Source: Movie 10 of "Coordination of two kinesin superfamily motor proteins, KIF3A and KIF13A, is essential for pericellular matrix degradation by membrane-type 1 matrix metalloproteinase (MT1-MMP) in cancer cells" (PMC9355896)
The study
The authors use siRNA knockdown and live imaging in HT1080 human fibrosarcoma cells to ask which kinesins (KIFs) take part in moving vesicles that contain MT1-MMP, a membrane-anchored protease.

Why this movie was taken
It belongs to a set of four comparing non-targeting, KIF3A, KIF13A and KIF9 siRNA. Here cells received KIF13A siRNA, then a plasmid for MT1-RFP (MT1-MMP tagged with red fluorescent protein), and were seeded on gelatin-coated glass. Red, the only channel, reports MT1-RFP; there is no separate marker for the nucleus, organelles or microtubules. Single panel, confocal mode on a Zeiss LSM 980, one image every 2 s; the printed clock (min:s) runs from 00:00 to 03:58. Scale bar 20 µm.

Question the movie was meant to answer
In a cell treated with KIF13A siRNA, where is MT1-RFP, and do MT1-RFP vesicles move, and if so where?

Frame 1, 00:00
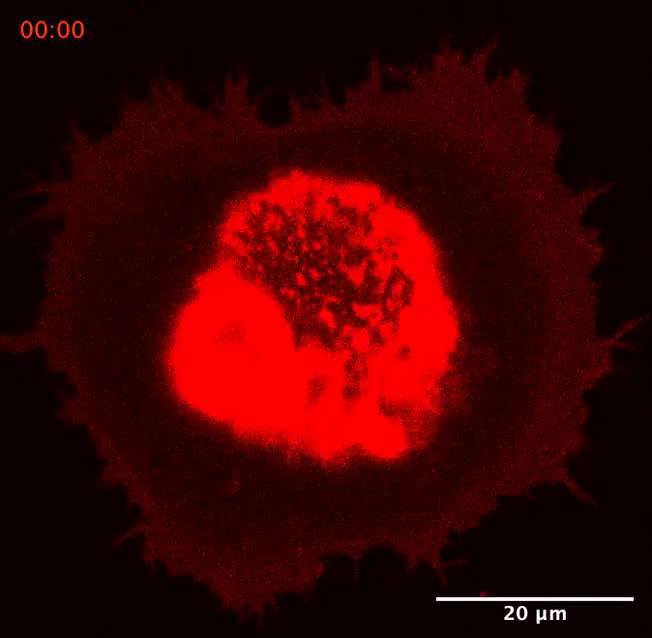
HT1080 fibrosarcoma cells use MT1-MMP, a membrane-anchored protease, to cut matrix at their surface. It is known to be made in the ER, pass through the Golgi, and travel in vesicles along microtubules, where kinesins generally drive transport toward the periphery. Endocytosis and recycling return part of the surface pool. KIF13A is a kinesin-3 motor linked in other cells to recycling endosomes, including their tubules, and to Golgi-to-surface cargo (PMC9081326). This experiment asks whether MT1-RFP vesicles still leave the cell centre after KIF13A siRNA.

At the start, the cell is well spread on gelatin, about 55 µm across, with thin filopodia or retraction fibres around its margin and no obvious single leading edge. Most MT1-RFP sits in a dense central mass about 30 µm wide, probably ER, Golgi and endosomes crowded around the nucleus; the signal is saturated, so single vesicles there cannot be resolved. Within it, a darker zone crossed by spots and short strands may be the nucleus with membranes above or below it, but without a nuclear marker this is a guess. Weak MT1-RFP along the spikes and outer lamella suggests that some protein has reached the plasma membrane. Between centre and edge only a few structures stand out: a vesicle-like spot about 3 µm outside the mass, a diffuse patch in the lower lamella about 4 µm from it, and another spot near the lower margin. That fits poor outward transport, but overexpression could also crowd the centre, and one frame cannot show movement.

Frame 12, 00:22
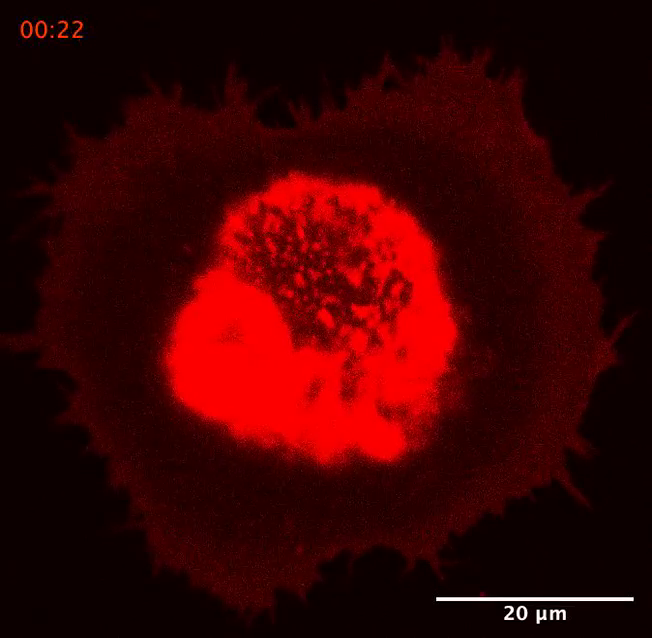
MT1-RFP stays concentrated in the cell centre for these 22 s, with no clear stream of vesicles leaving it. The central mass keeps its outline, while spots and short strands in its darker zone shift or change shape slightly. These are probably membrane compartments jostling or deforming locally, although small focus changes could look similar. The faint MT1-RFP spot just outside the mass stays in place, within about 0.1 µm, and the one near the lower margin is equally still. The diffuse patch in the lower lamella fades by 00:04 without a visible track, so it may have left the focal plane.

Kinesins commonly move cargo at about 1 µm/s, and MT1-MMP vesicles in macrophages were measured at about 0.35 µm/s (PMC10494930), so a moving vesicle should cover roughly 8–20 µm here, against some 8–17 µm between mass and edge. The lack of visible runs therefore fits reduced outward transport after KIF13A siRNA, but vesicles too dim to detect or out of focus remain possible, and this cell has no control beside it. Its margin is still active: the thin spikes change length and shape, so peripheral actin is probably still remodelling.

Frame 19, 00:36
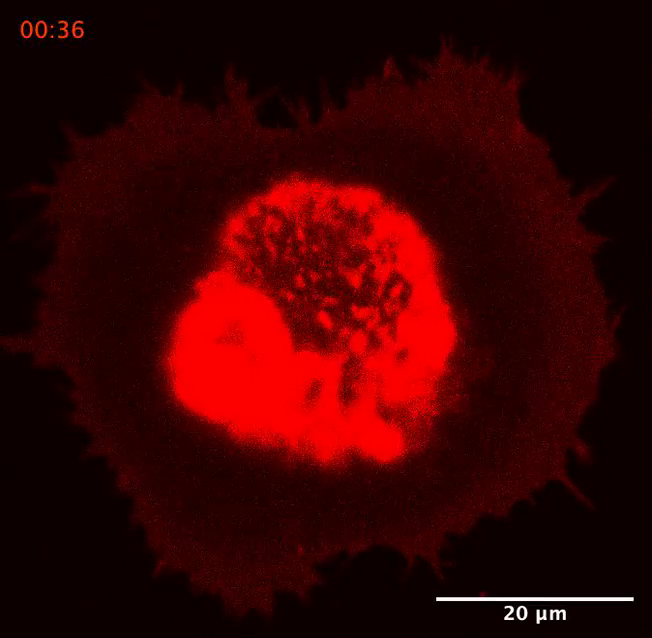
MT1-RFP remains held in the cell centre for another 14 s, and no vesicle can be followed from there to the edge. The compartments inside the mass differ in behaviour: larger strands and a ring-like piece on one side of the darker zone keep their place and shape, while the finest spots on the other side persist until about 00:32, then blur or drop out by 00:36. They may be small vesicles or tubules shifting locally, but a slight change in focus could also explain this, so it is not evidence of export.

The faint spot just outside the mass dims by roughly half but is still there at 00:36, in the same place within about 0.1 µm; another near the cell edge barely moves. This still fits weak long-range transport after KIF13A siRNA, though saturation could hide traffic within the mass. At the margin, one spike shortens while others persist, so the cell's edge is still remodelling even though the internal MT1-RFP pool hardly redistributes.

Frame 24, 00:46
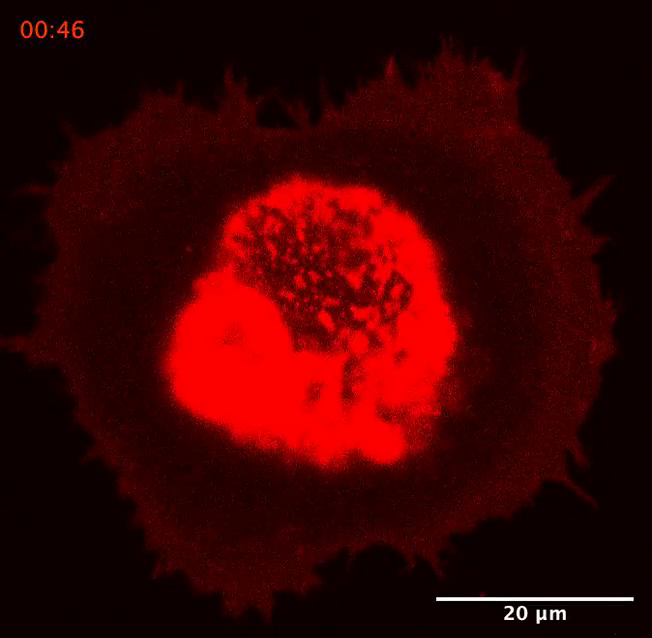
The MT1-RFP pool stays in the cell centre for another 10 s, and no vesicle can be followed from it to the edge. Inside the darker zone, the fine spots that blurred by 00:36 sharpen again by 00:46 in much the same area, while the larger strands and ring-like piece beside them hold their places. The weak MT1-RFP signal across the lamella also rises a little at the same time. The earlier loss was therefore probably a small change in focus or height rather than vesicles leaving, although local jostling may add to it.

Just outside the mass, the faint MT1-RFP spot becomes slightly clearer from about 00:40 and hardly moves through 00:46. It could be a vesicle tethered or paused there, since active kinesin transport would usually carry cargo several micrometres in this time. This fits weak long-range transport after KIF13A siRNA, but one stationary spot cannot show that the motor is the cause.

The margin still remodels modestly: a thin spike extends at one corner of the lamella while most others persist.

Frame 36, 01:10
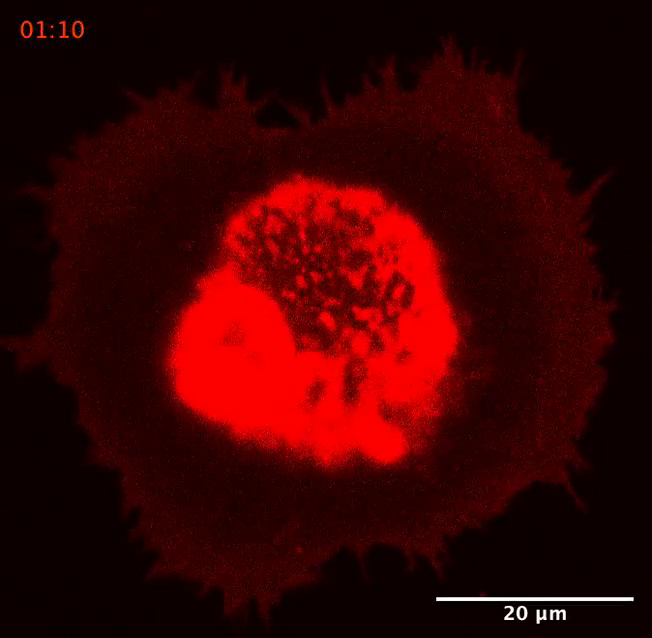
MT1-RFP stays in the cell centre for another 24 s, long enough for a kinesin moving at about 1 µm/s to reach the margin, yet no vesicle can be followed outward. The faint spot beside the mass remains within about half a micrometre of its earlier place. The second small spot, near the lower margin, flickers in brightness but does not move. Both are probably vesicles that are paused, tethered or attached to the membrane, so presence at the periphery does not by itself show recent delivery. About 2 µm from the marginal spot, on the side of the mass, an elongated MT1-RFP patch that was only just visible becomes easier to see. It stays in place, so it may be membrane gathering protein locally or rising into focus.

Within the darker zone, the larger strands and ring-like piece persist, while the finest spots thin out again and their pattern changes slightly. This fits local jostling or small focus shifts better than export. Retention agrees with reduced transport after KIF13A siRNA, without proving that cause.

At the margin, some spikes lengthen and others shorten, so edge remodelling continues without visible vesicle traffic.

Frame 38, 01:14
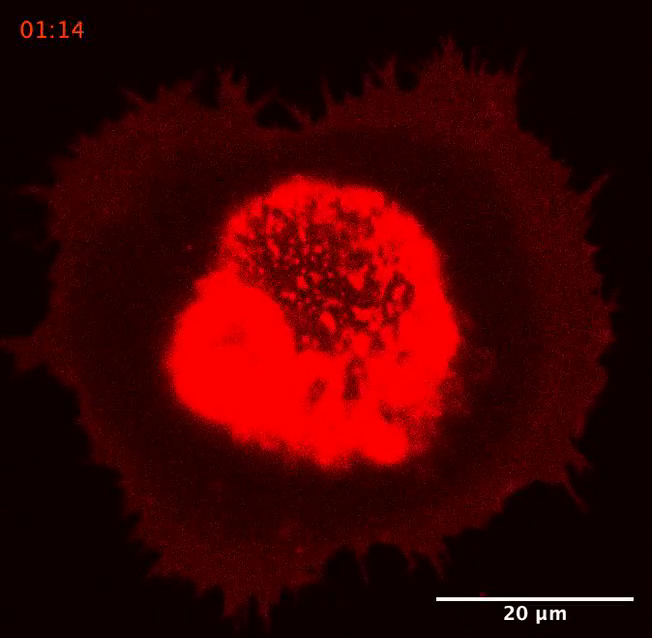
MT1-RFP stays in the cell centre over these 4 s, and no vesicle can be followed outward. The finest spots in the darker zone, which had thinned out by 01:10, sharpen again by 01:14 in much the same area, while the larger strands and ring-like piece keep their places. The faint spot just outside the mass becomes clearer at the same moment without moving, and a diffuse patch about 2 µm wide begins to show in the lower lamella, roughly 5 µm from the mass. Since separate structures sharpen together, a small change in focus or cell height explains this better than new vesicles forming or arriving; the patch has no visible path from the mass.

The vesicle-like spot near the margin also stays put, supporting the view that it is paused or tethered. Against the mass, on the side opposite the faint spot, a very weak curved patch of MT1-RFP, present since the start, is a little easier to see by 01:14. It may be a membrane fold or bulge, and it shows no outward run. The interval is too short to test long-range transport by itself, but it extends the retention seen so far.

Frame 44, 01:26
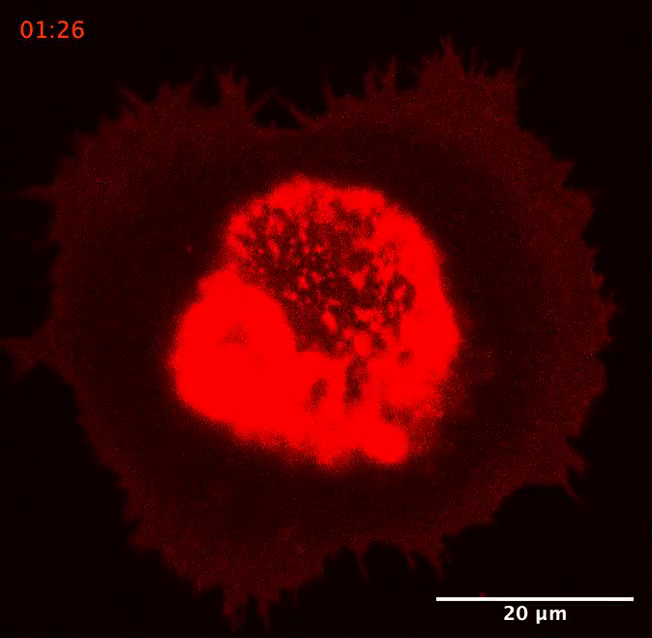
The cell keeps its MT1-RFP pool at the centre for another 12 s, and no vesicle can be followed outward, although a kinesin-driven run at about 1 µm/s would cover most of the distance to the margin. The diffuse patch in the lower lamella is clear by 01:16 and shifts less than 1 µm by 01:26, to nearly 6 µm from the mass. At about 2 µm wide it may be a cluster of vesicles, a larger endosome or a membrane fold, and its slow shift is no processive run. The faint spot beside the mass stays put; the spot near the margin keeps its place and only dims at 01:26.

Inside the mass, the larger strands and ring-like piece hold their places, while the fine spots shift only slightly before softening at 01:26. None leaves a visible track, so a small change in focus explains this better than fusion or export. Within the saturated lobe, a small dim gap becomes a little clearer. Membranes there may be rearranging, or the signal may have dropped just below saturation.

At the margin, a spike on the side nearer the curved patch withdraws and another shortens, while most persist. Edge remodelling therefore continues without visible MT1-RFP delivery, still consistent with impaired transport after KIF13A siRNA.

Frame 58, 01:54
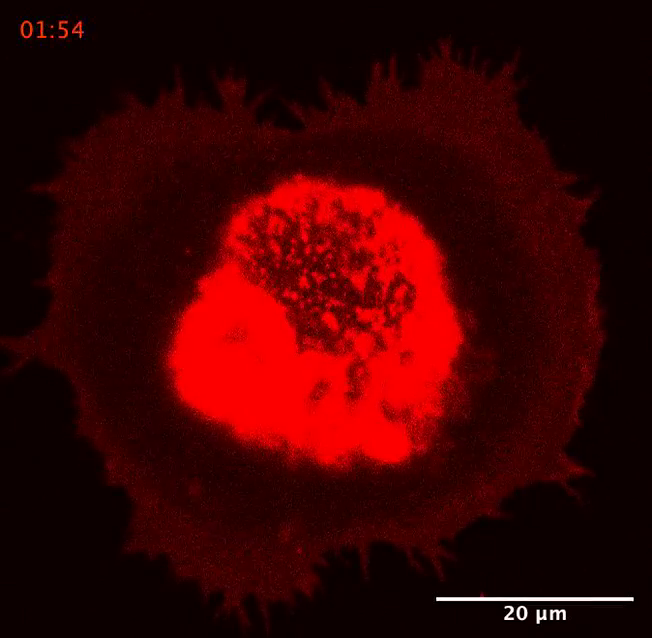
One MT1-RFP structure now moves, though slowly and mainly around the central mass: the diffuse patch in the lower lamella travels about 2 µm in 28 s, mostly after 01:36 at about 0.1 µm/s, and ends less than 1 µm farther from the mass. That is well below the 0.35 µm/s measured for MT1-MMP vesicles in macrophages (PMC10494930), so it may be carried by actin or membrane flow, or by a weakly engaged motor. Nothing can be followed from the mass to the margin, although a kinesin at about 1 µm/s could run that far. The spot near the margin and the one beside the mass hardly move, like paused or tethered vesicles.

Inside the darker zone, the ring-like piece and larger strands persist while the fine spots soften and then sharpen by 01:54. A small bright piece now shows within one of the gaps below this zone, perhaps a membrane compartment shifting locally or entering focus.

The margin changes more: a new spike grows from the upper lamella, while short spikes on the side nearer the curved patch withdraw and leave a smoother edge. The cell is thus still remodelling its periphery, so the lack of visible MT1-RFP export is not general inactivity, though this alone cannot assign it to KIF13A loss.

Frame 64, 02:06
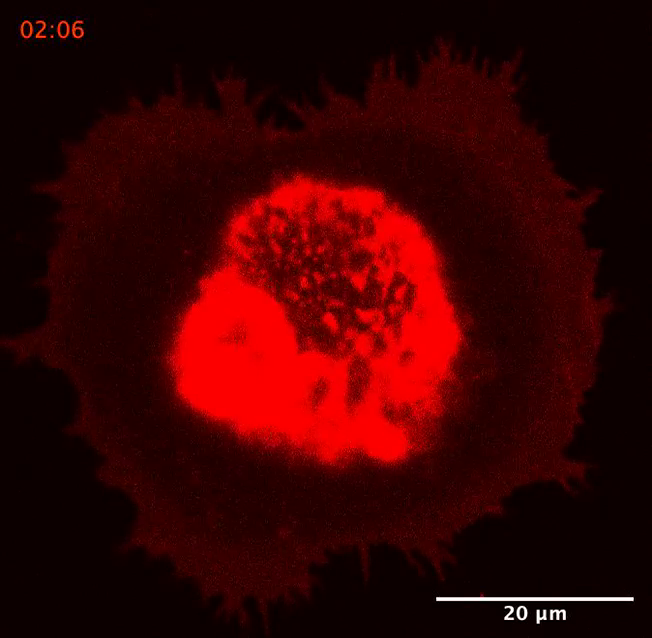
The cell keeps its MT1-RFP pool in the centre for another 12 s, and no vesicle can be followed to the margin. The slowly moving patch in the lower lamella turns: it shifts about 1 µm, now back toward the mass, and has dimmed by 02:06. A reversal at about 0.1 µm/s fits drift with its surroundings better than outward delivery by a kinesin. The faint spot beside the mass still does not travel.

Membranes inside the mass rearrange slightly. The small bright piece within the gap below the darker zone weakens by about 01:56 and is gone by 02:00, leaving the gap open through 02:06. Because the gap stays clear while its neighbours keep their places, the piece probably shifted out of plane or merged with the surrounding membrane; it shows no track toward the edge. The fine spots soften again at 02:06, the spot near the margin briefly drops almost out of view, and the dim gap in the saturated lobe is clearer, which suggests another slight change in focus or signal.

At the margin, short spikes grow from the edge that had smoothed by 01:54, one visible from about 02:00. The cell thus re-extends protrusions there, probably by actin assembly, without visible delivery of MT1-RFP vesicles.

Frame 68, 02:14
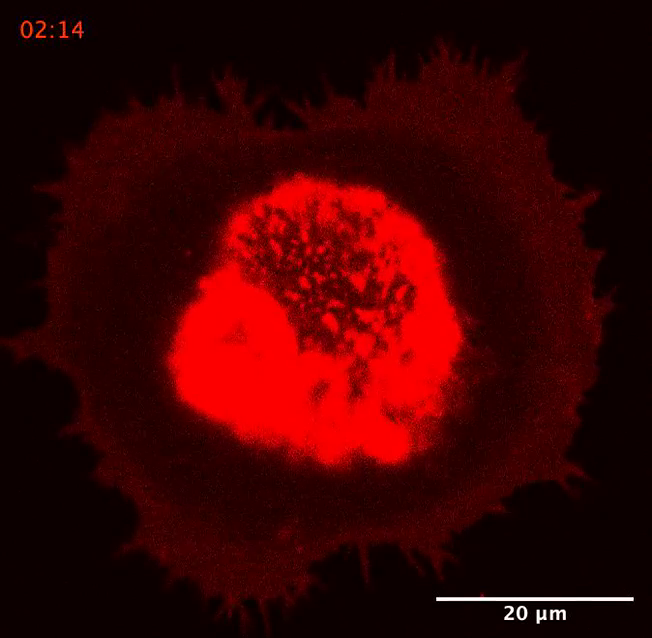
The cell still keeps its MT1-RFP in the central mass, and no vesicle can be followed toward the margin in these 8 s. A kinesin moving at about 1 µm/s could carry cargo roughly 8 µm in that time, yet the faint spot beside the mass hardly moves and remains best explained as a paused or tethered vesicle. The slowly moving patch in the lower lamella fades out of view during this interval without reaching the mass or the margin, so it probably dispersed or left the focal plane.

Inside the mass, the fine spots become sharper by 02:14, while the ring-like piece and larger strands keep their places. At the same moment, MT1-RFP signal encroaches on the gap below the darker zone, which had stayed open through 02:12. Because a bright piece also showed in a gap there when the fine spots sharpened at 01:54, membranes probably move in and out of the focal plane; this makes the earlier idea of merging less likely. Neither change shows export.

Most marginal spikes persist with small shape changes. Retention remains consistent with impaired outward transport after KIF13A siRNA, but this interval adds no independent test.

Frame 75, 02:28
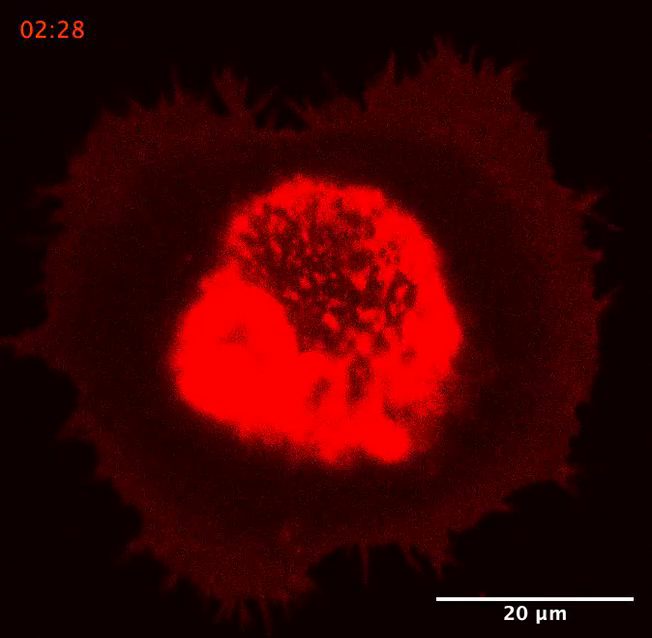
The cell keeps its MT1-RFP in the central mass for another 14 s, and no vesicle can be followed outward, although a run at about 1 µm/s would cover most of the way to the margin. The faint spot beside the mass begins to creep, about half a micrometre, mostly after 02:24. It moves along the edge of the mass and slightly toward it, not outward, and far more slowly than a kinesin run, so a loosely tethered vesicle is likelier.

Inside the mass, membranes make a small local change. In the gap below the darker zone, a bright piece separates visually from the gap's wall by about 02:18 and remains there through 02:28, even as the fine spots soften again. Since it outlasts that softening, focus alone explains it less well than my last note suggested. It is probably an MT1-RFP-containing compartment that shifted or deformed within the gap, and it goes no farther.

At the margin, a thin spike becomes visible on the side nearer the curved patch while others nearby shorten, so edge remodelling continues. Local membrane motion without visible export remains consistent with KIF13A loss, but does not establish it as the cause.

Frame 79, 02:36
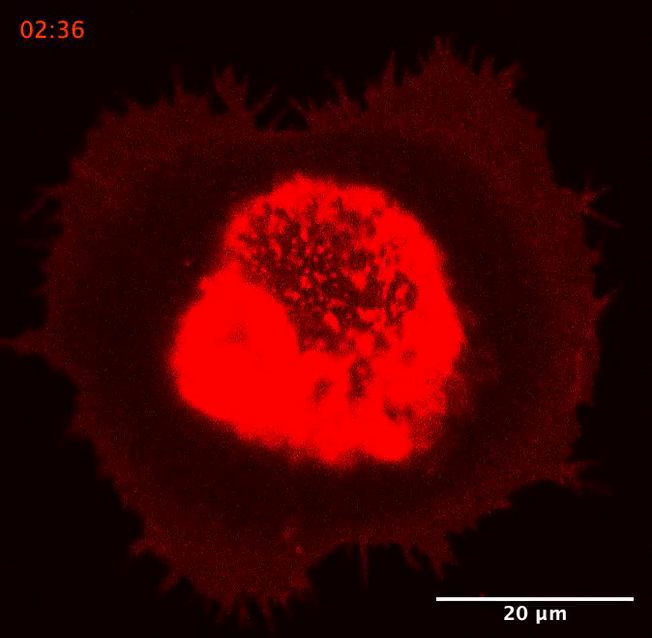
The cell still keeps its MT1-RFP in the central mass, and no vesicle can be followed outward in these 8 s. The faint spot beside the mass keeps creeping along the mass's edge, another half micrometre at about 0.07 µm/s, without moving away from it. That steady, slow shift is several times below typical kinesin speed, so it fits a vesicle carried with its surroundings or on a weakly engaged motor.

The fine spots in the darker zone sharpen progressively toward 02:36. The spot near the margin and the weak curved patch on the side opposite the creeping spot also become clearer, each in its earlier place. Such distant structures sharpening together point to a small return of focus rather than new vesicles, and the marginal spot still behaves as if tethered.

The bright piece in the gap below the darker zone persists and looks more compact at 02:36. Because it survives both softening and sharpening, it is probably a real MT1-RFP compartment held there.

At the margin, spikes lengthen or become visible, most clearly near the lower corner on the curved-patch side. Actin-driven extension is likely, but the same focus change may exaggerate it. Retention remains consistent with KIF13A loss, without proving it.

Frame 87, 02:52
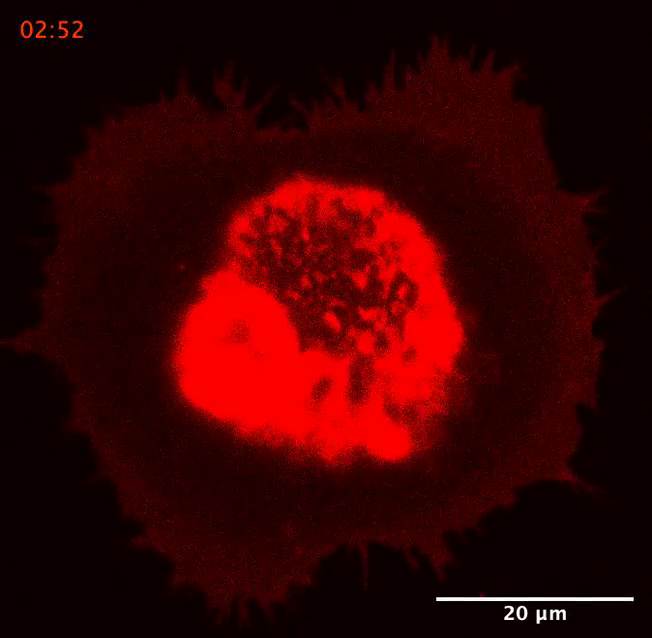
The cell still keeps its MT1-RFP in the central mass, with no long outward run in these 16 s. The faint spot beside the mass continues its creep, another three-quarters of a micrometre, mostly after 02:44. It follows the curve of the mass at a nearly constant distance, so this is not outward travel. At about 0.05 µm/s it is far below typical kinesin speed, and it is more probably a loosely tethered vesicle drifting with its surroundings than one on a processive run.

Inside the mass, the piece in the gap below the darker zone fades gradually and is no longer distinct by 02:52, so my suggestion that it was held there was too strong. The fine spots, the curved patch and the spot near the margin also weaken, so a change in focus or signal probably contributes, although local membrane movement is possible.

At the margin, a forked group of spikes near the lower corner on the curved-patch side is reduced to one main spike, while another farther up lengthens. Edge remodelling thus continues without visible MT1-RFP delivery.

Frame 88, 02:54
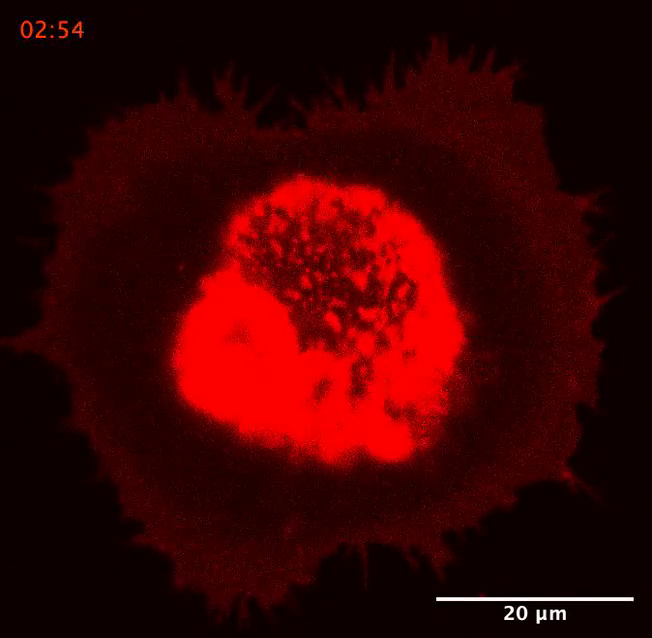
The cell keeps its MT1-RFP in the central mass, and these 2 s, in which a kinesin at about 1 µm/s would cover only about 2 µm, are too short to test long-range transport. The fine spots in the darker zone sharpen together, the weak curved patch becomes slightly clearer, and a bright piece shows again in the gap below that zone. So many structures returning at once again points to a small change in focus or cell height. The piece therefore probably slipped out of plane by 02:52 and did not leave, although local membrane movement may add to it.

The faint spot beside the mass stays put, so its earlier creep does not become a run. At the margin, MT1-RFP brightens at the base of the spike near the lower corner on the curved-patch side. The mass lies more than 10 µm away, so this is not cargo that left it within this interval; a membrane fold or a local vesicle coming into focus is more likely.

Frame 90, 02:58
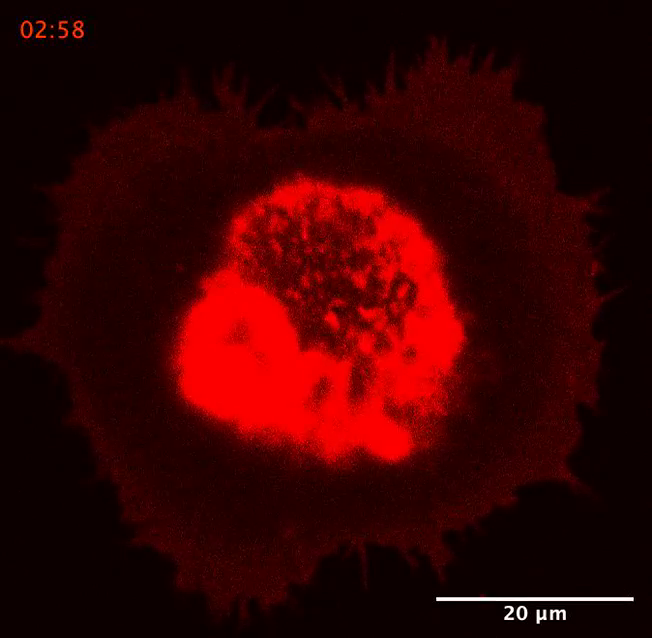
The cell keeps its MT1-RFP in the central mass over these 4 s, and no vesicle can be followed outward, though a kinesin-driven run would cover only about 4 µm in that time. The fine spots in the darker zone soften step by step, the piece in the gap below fades by 02:56 and is gone by 02:58, and the curved patch weakens. Meanwhile the dim gap in the saturated lobe becomes clearer and a fainter one shows beside it. Because these changes come together while the ring-like piece and larger strands hold their places, the focal plane or signal level has probably shifted again, rather than membrane being exported. The faint spot beside the mass dims without travelling.

At the margin, the bright spot at the base of the lower-corner spike fades, so it gives no evidence of lasting delivery. A small MT1-RFP streak becomes visible at the edge farther up the same side by 02:58. It lies about 14 µm from the mass, too far for cargo leaving it within this interval, so a membrane fold or local vesicle is likelier.

